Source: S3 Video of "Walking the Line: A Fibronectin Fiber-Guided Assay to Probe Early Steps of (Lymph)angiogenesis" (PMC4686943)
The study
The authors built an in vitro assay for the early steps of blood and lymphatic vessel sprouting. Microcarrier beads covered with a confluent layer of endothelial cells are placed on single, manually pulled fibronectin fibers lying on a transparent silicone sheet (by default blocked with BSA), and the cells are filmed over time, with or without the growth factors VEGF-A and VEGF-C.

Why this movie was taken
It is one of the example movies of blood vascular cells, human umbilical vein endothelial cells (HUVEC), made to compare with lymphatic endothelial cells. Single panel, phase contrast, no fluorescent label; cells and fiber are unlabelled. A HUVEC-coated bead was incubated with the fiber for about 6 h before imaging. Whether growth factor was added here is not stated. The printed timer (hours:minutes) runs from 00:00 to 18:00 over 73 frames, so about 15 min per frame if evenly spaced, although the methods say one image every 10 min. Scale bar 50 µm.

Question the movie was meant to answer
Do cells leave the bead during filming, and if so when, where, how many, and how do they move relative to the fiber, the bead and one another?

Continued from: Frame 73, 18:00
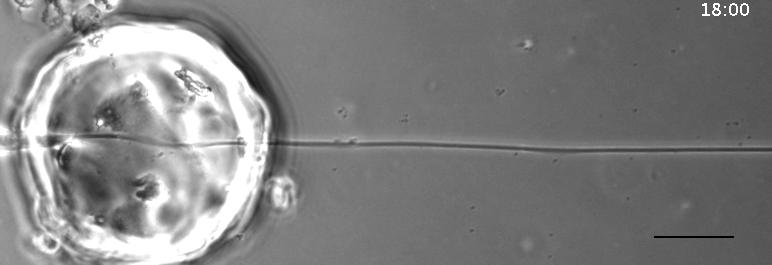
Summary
Endothelial cells on the bead leave their layer by gripping a single fibronectin fiber, probably through integrins, and crawl along it using protrusion, contraction and rear release. At 00:00 no cell body was on the fiber, but a faint lamella already reached roughly 60 µm past the bead. The leader's body emerged behind it by 01:00. Others followed at about 02:00, 03:30, 06:15, 08:30 and 12:45, usually protrusion first. They moved outward in bursts, often near 70 to 120 µm/h, with stalls, bunching and brief reversals. Side protrusions onto the silicone repeatedly collapsed, so bodies mostly returned to the fiber. Cells two and three travelled together, and cells four and five shared one outline around 10:15 before uncoupling by 13:15. The fifth collapsed into blebs by 14:15, and the sixth passed it by 15:00 and towed it out of view after 17:15. The layer left on the bead kept rearranging, but a seventh attempt failed by 16:00. The bead itself crept about 35 µm along the fiber toward the file by 15:15, with a temporary setback near 09:00, and then slipped back about 15 µm. The outer fiber was free of cells again at 18:00.

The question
The movie answers this partly. Cells clearly leave. I count six on the imaged side, all emerging where the fiber exits the bead, between about 00:45 and 13:15; the 06:00, 10:15 and 14:15 frames show successive cells on the fiber. The exact number and identities are inferred from 15-minute steps and merged outlines. Movement is fiber-guided and outward overall, but intermittent. Cells form a loose file whose contacts form and break rather than a chain with fixed spacing. The study itself describes a cell pair as migrating collectively while its spacing changes, so this file may still count as collective outgrowth. Phase contrast cannot show whether junctions persist, the bead's halo hides early steps, and the first protrusion predates the filming. Far-side departures remain unsettled. One movie without a stated growth-factor condition cannot establish what triggers departure or how HUVEC differ from lymphatic cells.

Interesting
1. A blebbed cell, probably dying, became cargo: the fifth never re-spread after 14:15, yet later advanced in near step with the sixth. Towing is fairly certain; death and the nature of the link are not. Thin cytoplasm bridged the two before the collapse, so the sixth may also have pulled it backward. A caspase reporter, a membrane-integrity dye and labelled VE-cadherin would test these.

2. Departure may depend on tension in the remaining layer. The seventh cell's taut web vanished by 16:00 as the bead slipped back and taut material gathered on the far side. A tug-of-war is plausible, but bead movement could have torn the web (low confidence). In the companion movie of a lone HUVEC, the bead instead slid about 45 µm away as the cell left, so bead movement alone does not reveal who is pulling. Laser-cutting taut strands, inhibiting myosin and fixing the bead would separate these.

3. Side protrusions probed the silicone and failed repeatedly (04:45 to 05:15, 10:15 to 11:00), and the lone HUVEC in the companion movie does the same. Cells may choose their path by adhesion strength after probing rather than by avoiding the surface. The probing is certain, the mechanism moderately so. Comparing blocking conditions while imaging labelled paxillin would test it.

